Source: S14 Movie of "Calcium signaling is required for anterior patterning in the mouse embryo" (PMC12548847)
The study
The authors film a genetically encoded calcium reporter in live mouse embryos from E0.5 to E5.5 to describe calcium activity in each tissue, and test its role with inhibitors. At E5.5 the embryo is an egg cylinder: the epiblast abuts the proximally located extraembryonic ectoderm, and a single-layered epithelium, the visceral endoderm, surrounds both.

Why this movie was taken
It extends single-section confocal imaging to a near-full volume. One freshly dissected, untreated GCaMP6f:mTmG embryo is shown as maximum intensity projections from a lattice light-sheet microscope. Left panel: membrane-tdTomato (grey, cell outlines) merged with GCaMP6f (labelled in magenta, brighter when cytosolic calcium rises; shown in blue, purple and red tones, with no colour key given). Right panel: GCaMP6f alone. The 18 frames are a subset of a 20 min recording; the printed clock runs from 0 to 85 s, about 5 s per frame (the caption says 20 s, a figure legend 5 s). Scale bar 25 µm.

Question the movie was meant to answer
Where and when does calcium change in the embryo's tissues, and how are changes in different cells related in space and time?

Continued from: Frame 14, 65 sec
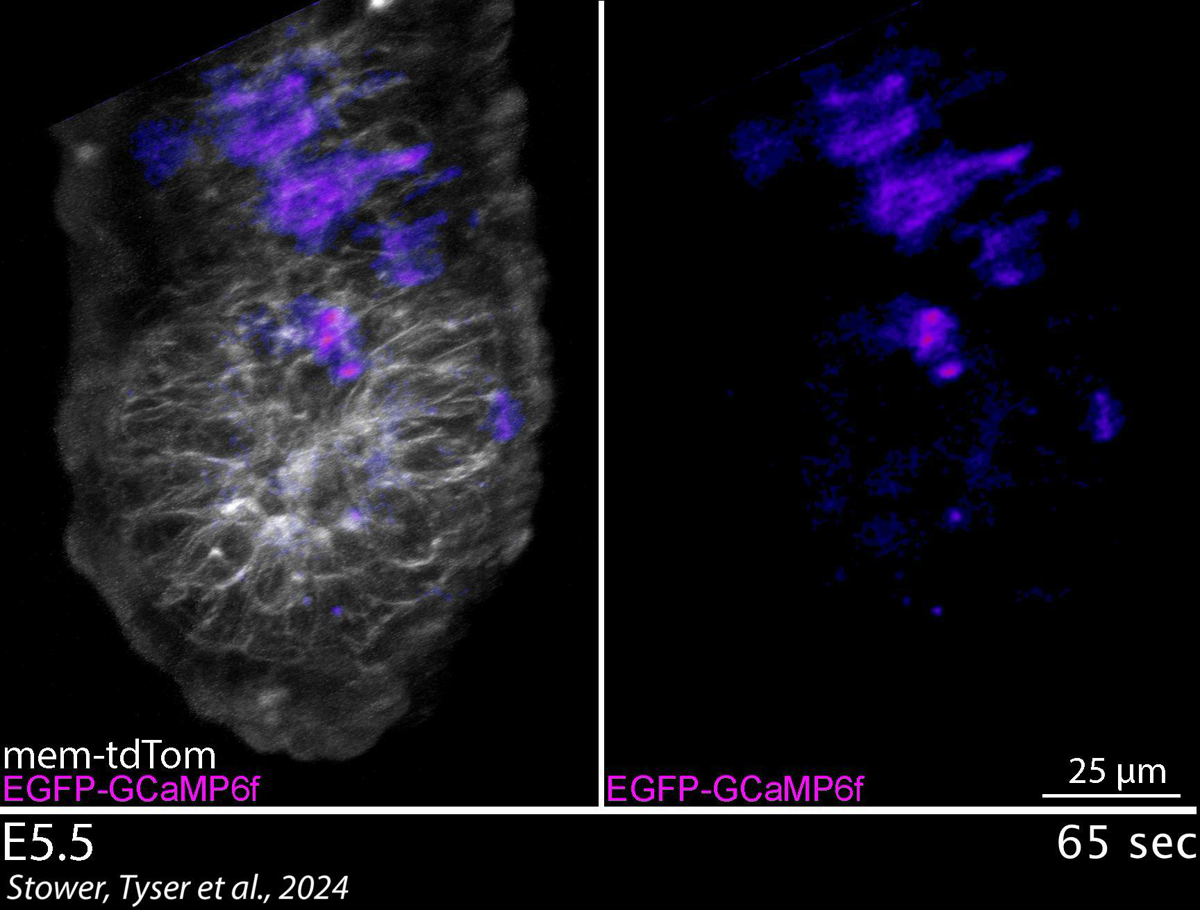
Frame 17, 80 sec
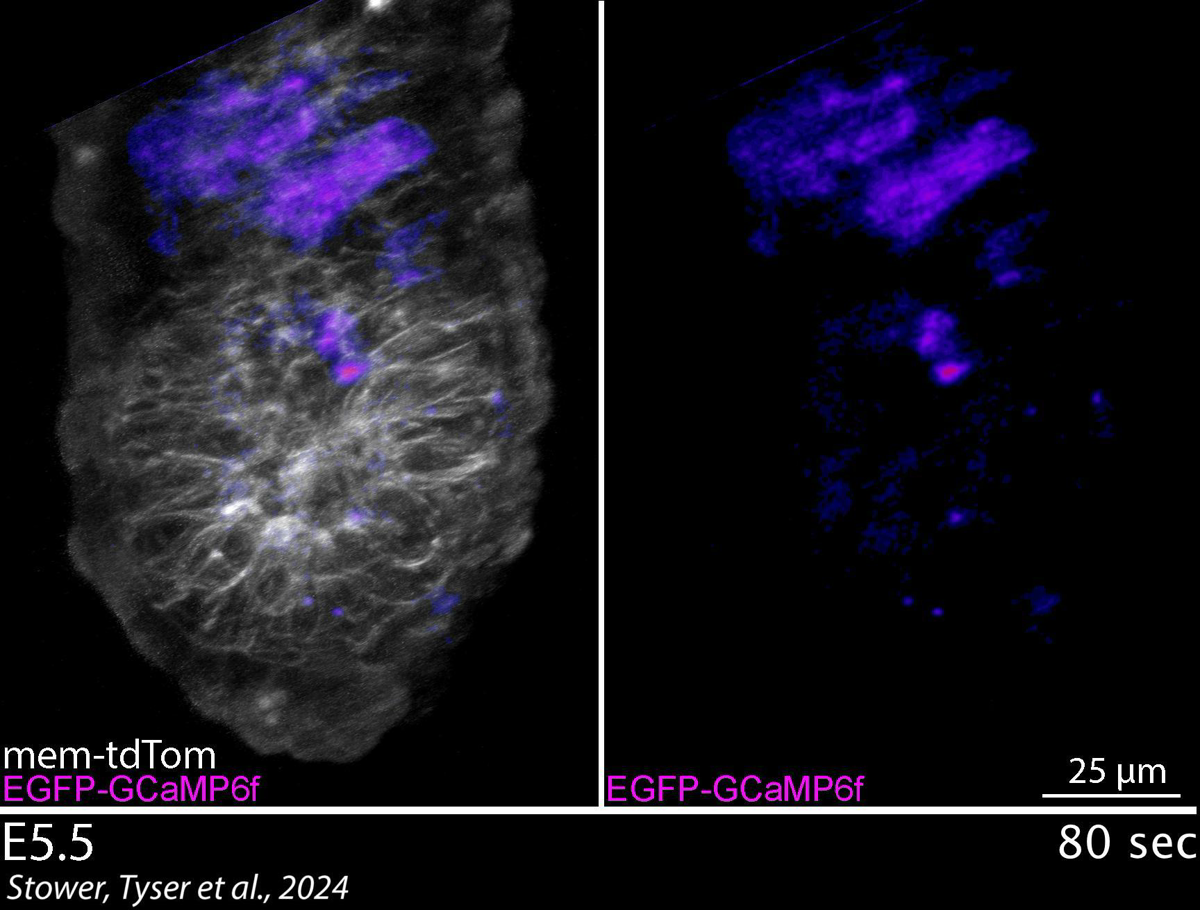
The embryo's calcium activity has moved to its proximal half, while the epiblast wave is over and its source has faded to a speck. Two territories, probably extraembryonic ectoderm or overlying visceral endoderm, brighten together. The elongated patch fills its lateral arm until GCaMP6f ends in a smooth, rounded border about 30 µm from its other end, as expected if calcium reaches a cell edge. It could be one large flattened cell or more than one.

On the opposite side, a faint patch changes little until 70 s, then by 75 s fills the gap to its bright neighbour. This ground was already raised at 0 s and had gone dim by about 30 s, so the same cells have probably signalled again rather than being newly recruited, which hints at repeated, local oscillations. A small spot appears distal to it and grows by 80 s, possibly early recruitment. The jump suggests amplified release rather than slow diffusion. A dark strip persists between much of the two territories, so a shared trigger is unproven.

Meanwhile the compact cell keeps fading. The boundary patch's main body dims as its distal spot intensifies and persists, which favours a separate cell or subcellular domain and argues against a brief local release.

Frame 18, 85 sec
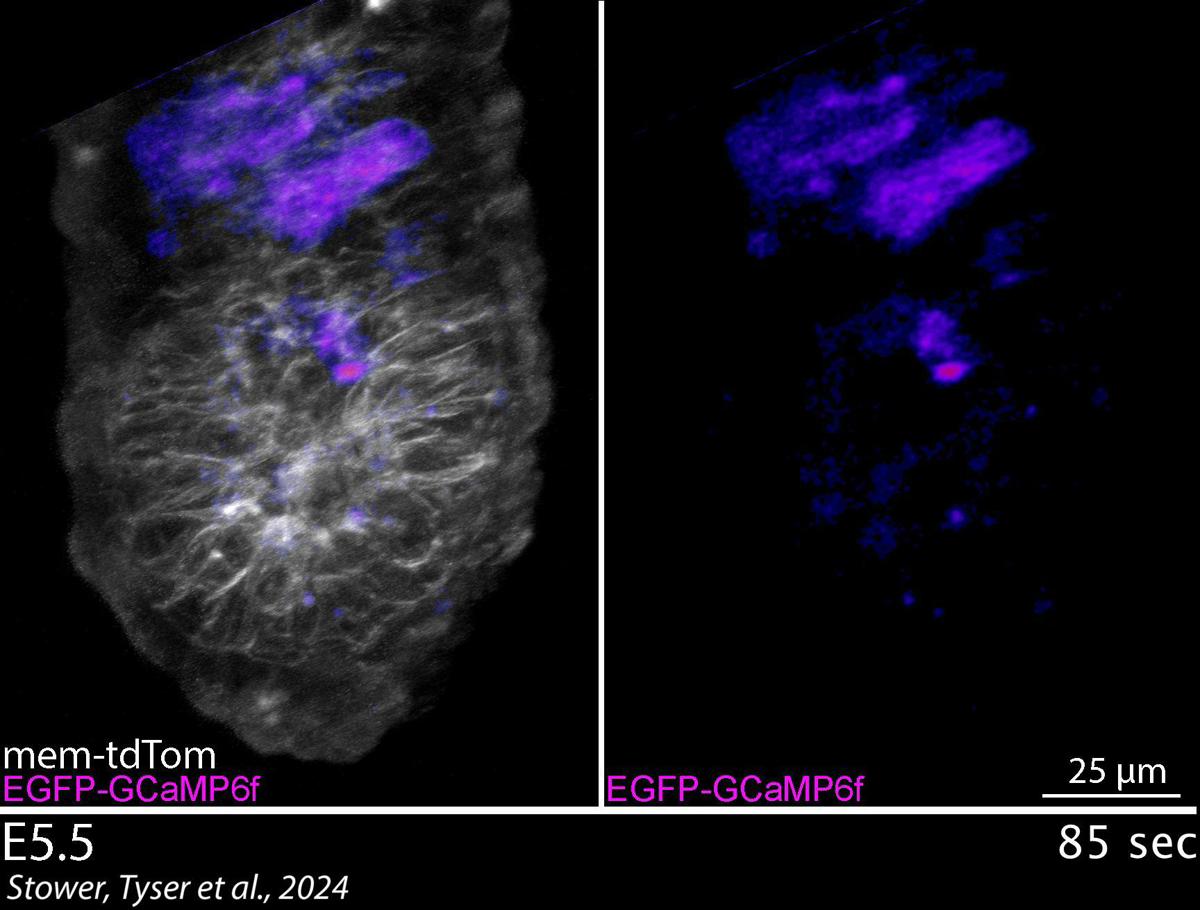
Calcium is still building in the proximal tissue, but its territory has stopped expanding. The elongated patch brightens, most clearly along the middle of its arm, while its rounded lateral border stays put. This strengthens the case that a cell edge confines the signal, with continued release or entry raising calcium behind it. The opposite territory keeps its outline and brightens little, so the two are not rising in step. Its small distal spot persists slightly brighter but remains largely separate, so recruitment is still only possible.

The compact cell has almost recovered. The boundary patch's distal spot stays intense 20 s after it appeared, while the main body remains dimmer, again pointing to separate control. The wave's source has lost its last bright speck and has not re-fired.

Over 85 s, the embryo therefore shows one multicellular wave spreading through epiblast territory and slower, local proximal signals with no visible link to it. The recovery of the proximal territories falls outside these frames.

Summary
The E5.5 embryo signals in at least two calcium modes. Cells probably raise cytosolic calcium by store release or entry, relay a signal to neighbours, then restore it with pumps; GCaMP6f shows the rise and fall, not the mechanism. At 0 s, scattered proximal patches are raised and the epiblast is mostly quiet. By 5 s a spot ignites at the lateral edge, most likely in visceral endoderm, just distal to the epiblast–extraembryonic ectoderm boundary. Calcium then sweeps from the basal toward the apical side of the wedge-shaped epiblast and sideways; by 20 s it spans about 35 µm from the source inward. Spread then slows, recruited cells peak at about 25–35 s, and most are clearly recovering by 45 s. The initiating site declines slowly until 55 s, falls to a dim remnant by 65 s and does not re-fire. Proximally, probably in extraembryonic ectoderm, a compact cell rises and fades; the outermost patch fades by about 30 s and rises again at 75 s; an elongated patch builds from about 55 s. Both remain high at 85 s. If frames are really 20 s apart, durations are fourfold longer and speeds fourfold lower.

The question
The movie answers it partly. Calcium in epiblast territory changes as one multicellular wave with a basal-to-apical component (5–25 s), whose recruited cells recover before its source (45–65 s). Signal duration falls with distance, from about 50 s at half height in the source to 20–30 s in most recruited epiblast and less at the far margins. In the proximal half, changes are local, with some possible hand-over between neighbours (25–35 s), later build-up (55–85 s) and one territory that signals twice. No visible path links the two, although the later proximal rise follows the wave and a hidden link cannot be excluded. The visceral endoderm shows no widespread activity, but probably contains the wave's source and a brief late neighbour (45 s). Projection leaves cell identities and contacts uncertain, and one embryo over 18 frames cannot show how typical this is.

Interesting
1. The source outlasts the cells it recruits (25–55 s), then clears as fast as the quickest of them. In the study's single-section E5.5 movies, visceral endoderm cells often brighten alone without igniting the epiblast in that section, so this cell may be unusual, perhaps stressed or damaged by dissection. The kinetics are clear; the cause is a guess. A visceral endoderm marker, a death dye and continued imaging would identify the cell and its fate.

2. The wave runs from base toward apex and stays on one side of the epiblast, reaching the boundary only as a brief, late bridge (30–40 s). Two other light-sheet movies of the study show calcium rising in epiblast cells on several sides, and one is described as an apical-to-basal wave, so the epiblast can probably be entered from either face. A local outside trigger that fades, or limited coupling, could confine this one. I am moderately sure of direction and confinement. Gap-junction blockers, ATP-receptor blockers and calcium uncaging in visceral endoderm or at epiblast apices would separate these.

3. The boundary patch stays raised throughout, and its distal spot intensifies as the main body dims (65–85 s). It could be two cells, a subcellular domain or a dying cell's fragment; strong reporter expression may contribute. The persistence is clear, its meaning is not. Single-plane volumes, a calcium-insensitive co-reporter and a caspase marker would help.

